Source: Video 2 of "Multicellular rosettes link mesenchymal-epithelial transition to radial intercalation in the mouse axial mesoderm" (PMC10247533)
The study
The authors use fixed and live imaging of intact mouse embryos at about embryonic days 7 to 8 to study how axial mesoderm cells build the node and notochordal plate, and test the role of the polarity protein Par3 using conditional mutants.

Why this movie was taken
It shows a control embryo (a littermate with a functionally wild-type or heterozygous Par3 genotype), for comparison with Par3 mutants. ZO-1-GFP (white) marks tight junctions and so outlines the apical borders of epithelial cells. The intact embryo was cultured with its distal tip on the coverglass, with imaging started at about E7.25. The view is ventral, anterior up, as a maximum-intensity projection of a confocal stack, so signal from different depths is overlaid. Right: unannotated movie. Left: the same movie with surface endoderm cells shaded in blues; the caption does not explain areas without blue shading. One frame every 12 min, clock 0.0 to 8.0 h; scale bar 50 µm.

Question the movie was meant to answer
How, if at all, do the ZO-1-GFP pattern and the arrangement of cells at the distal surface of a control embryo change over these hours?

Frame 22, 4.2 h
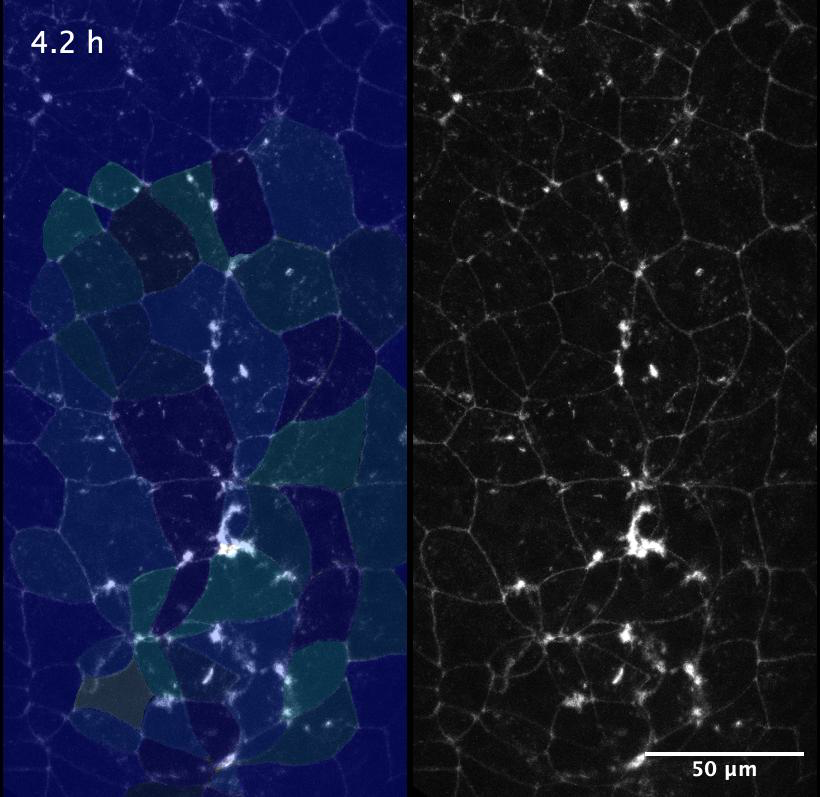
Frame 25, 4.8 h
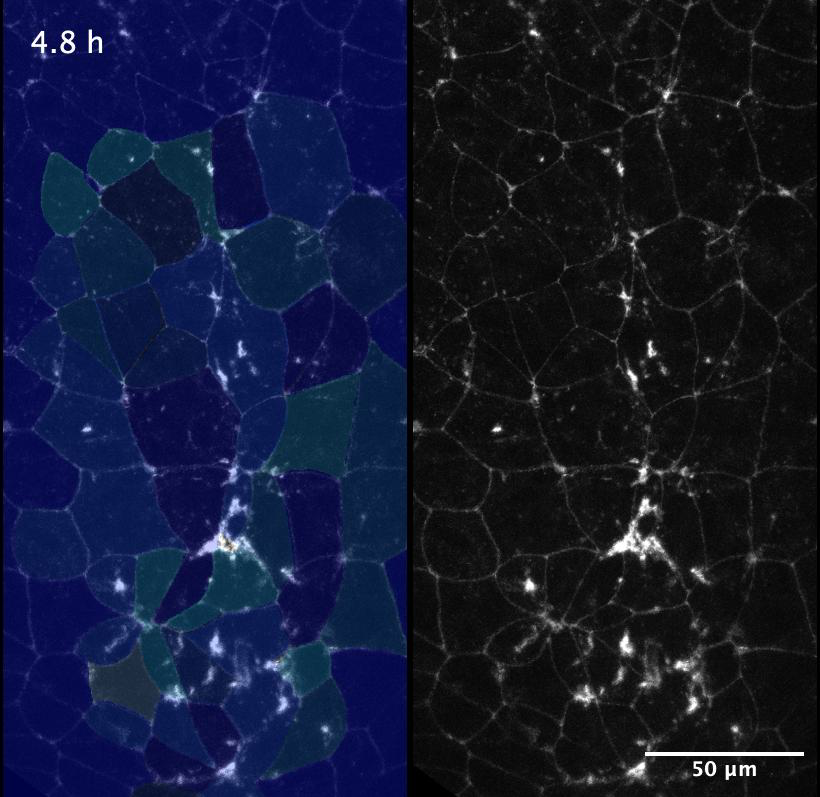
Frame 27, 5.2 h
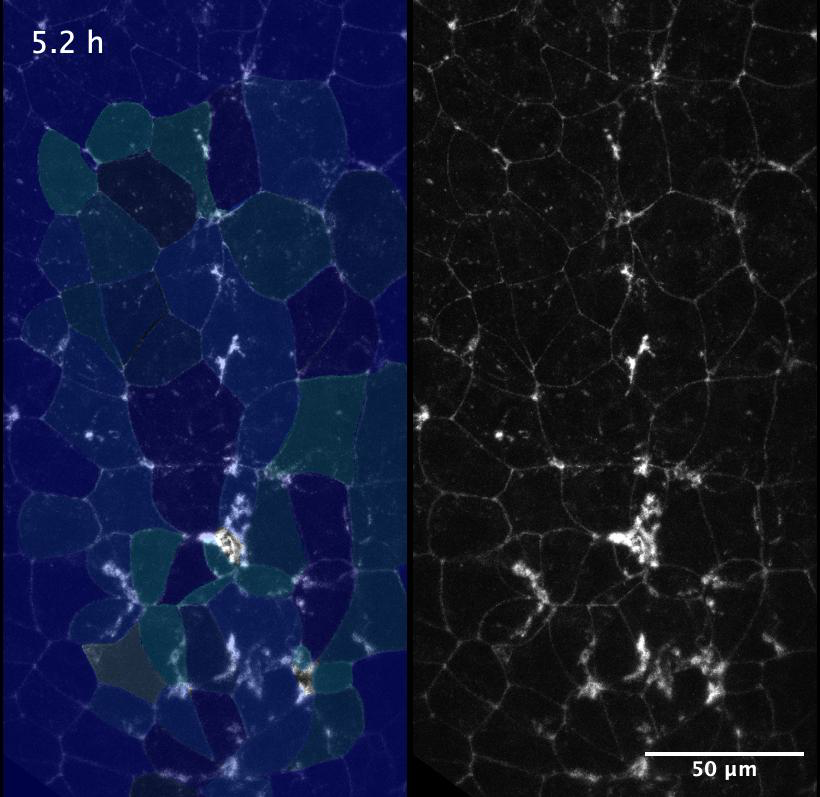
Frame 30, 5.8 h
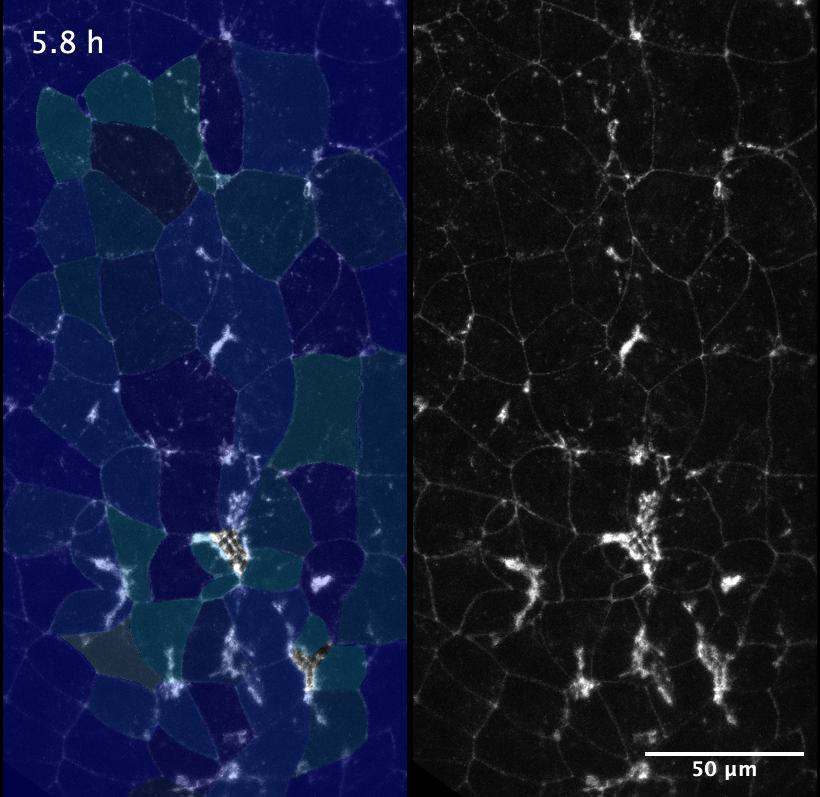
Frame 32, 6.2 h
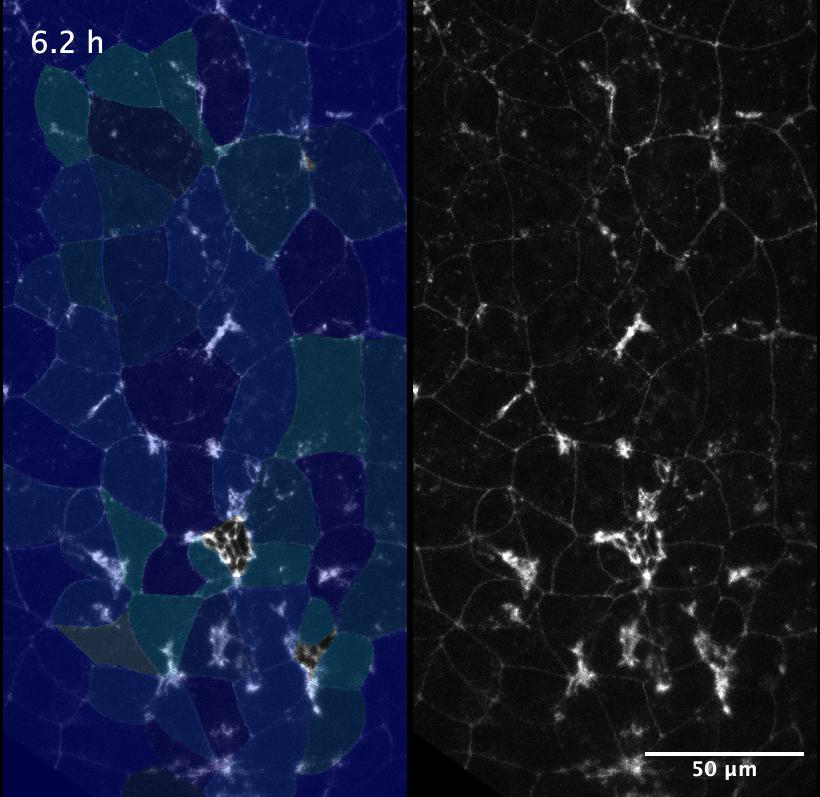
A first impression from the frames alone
Two separate openings widen between the halves of a just-divided endoderm cell. Seen: an endoderm cell just behind the midline cluster pinches at 5.0 h and is two outlines flanking the ZO-1 by 5.2 h, as the unshaded patch grows from about 10 to 40 square µm. At the posterior-lateral site another endoderm cell splits at 4.8-5.0 h and an unshaded slit appears in its cleft, later forking between the re-spread daughters. Established: epithelial cytokinesis remodels junctions and lets neighbours enter the cleavage site. Inference: emerging mesoderm may exploit the new daughter interface as a low-resistance entry route, or clusters may bias where the roof divides. The small midline patch predates its division (4.4 h), so division would aid widening there, not initiate it. Insertion through a division site of the covering layer is not suggested by the background.

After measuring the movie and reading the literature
Two mesoderm openings beside splitting cover cells
In one live mouse embryo, 2 of 5 openings through which midline tissue reached the surface, the two largest, widened as a covering cell beside each appeared to divide, but 3 smaller ones did not, and whether division helps is untested.

What was not tested comes first: no division block, no nuclear marker, no randomised comparison, and no second lineage-annotated embryo in which clusters start covered. So this is a timing match at 2 of 5 openings in one control embryo, and cause is open.

The node's mesoderm forms beneath a thin endoderm roof and has to come through it. The first reader noticed that two sites open beside roof cells that have just split. The pixels bear this out.

At the posterior-lateral site one endoderm cell shrinks from 398 to 191 µm² between frames 21 and 25, is in two pieces at frame 26, and the larger piece re-spreads while the smaller recovers only partly. That is the shape history of mitosis. The opening crosses threshold at frame 26, at 16 µm², and soon sends an arm between the sisters. At the midline the roof cell just behind the cluster is waisted at frame 26 and is two rounded outlines flanking the cluster at frame 27. The patch was already 20-29 µm² and not growing over frames 23-25; it reaches 57 µm² at frame 27 and 121 at frame 31. Saturated ZO-1 does not explain the early patch.

Onset at the midline is uncertain. Fig. 5B appears to show this cluster, with no surface area in panels like frames 25 and 27 and a sliver in the one like frame 29. By that account exposure follows cleavage; by the movie overlay it precedes it. The match is by eye.

Against a role for division: three smaller openings form between cells not seen to divide; at least two splits open nothing; and the midline patch grows fastest, about 40 µm² per frame, over frames 31-37, well after the split. In this embryo a division was neither needed for nor enough to make an opening. A rough estimate puts two of five at a few percent by chance, but the sites were picked after seeing them and the division count is incomplete. None of four other movies clearly repeats it; S3 has one ambiguous event and the rest lack endoderm lineages.

The paper reports roof cells bending before gaps appear, and in the passages read does not discuss the splits. I did not view Fig. S6. The idea has a strong precedent: in fly embryos division of an ectoderm cell lets the first macrophage enter, with mitosis blocked and accelerated to prove it. Frog multiciliated cells choose particular vertices. My few title-and-abstract searches found nothing on this for node emergence.

My view: a real coincidence in time and place at two sites, a possible new case of division-aided entry. The deciding test is to count openings against recent sister interfaces in several lineage-tracked embryos.

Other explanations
1) Coincidence in a proliferative roof, about 40%. FOR: at least two other same-coloured pairs arise with no opening (left teal f17-18; anterior-left teal by f16); three small openings (first detected f32, f37, f39) lie between differently coloured cells not seen to divide in f26-41; sites chosen after the fact. A hand estimate (about 6 divisions in about 42 cells over 8 h, 4 bordering cells, plus or minus 0.4 h) gives about 0.06 divisions expected per opening, making 2 of 5 about a 3% event; this speaks against pure coincidence but rests on an incomplete division count and higher local division would weaken it.
2) Emerging cluster triggers or orients the roof division, about 10%. FOR: the paper reports roof cells deform toward rosettes before gaps. AGAINST: nothing here measures tension or spindles.
3) No mitosis, one cell pinched or torn, or mis-drawn, about 5%. AGAINST: shrinkage over several frames then recovery of the larger piece, with outlines visible in the unannotated panel. FOR: the smaller lateral piece does not recover fully; no nuclear marker.

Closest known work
Nearest opened: PMC9271085, a commentary on Akhmanova et al., Science 2022 (original not opened): in Drosophila, mitosis of one ectoderm cell at the entry point lets the pioneer macrophage in, shown by blocking and accelerating mitosis. Same: a barrier cell's division coincides with entry. Differs, and what is left as new: a mesoderm rosette coming out through a covering epithelium in mouse, at two sites in one embryo, correlation only.
PMC9616887 (passages read): Xenopus multiciliated cells insert at four-fold or higher vertices; no role for division in those passages.
PMC10247533 (source, passages read): emergence and roof deformation, no division.
PMC6553843 (abstract only): visceral endoderm divisions and AVE migration. PMC8034978 (abstract only): persistent cytokinetic bridges torn open in zebrafish Rab25 mutants.

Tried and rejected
Saturation as source of the early midline patch: rejected, it survives brightness correction, though Fig. 5B disagrees on onset. Duplicate frames: rejected. 'All openings use sister interfaces': rejected, 3 of 5 do not. 'Every roof division opens a gap': rejected. S2 as the same footage as S3-S5: not supported, single-frame correlation at most 0.15. S3 frames 27-31: overlay suggests a split beside a cluster marked unemerged, raw outlines too faint. S1: no clear division in frames viewed. S4, S5: close-up of first 16 frames only. Not done: full division census, randomisation, Fig. S6 image.

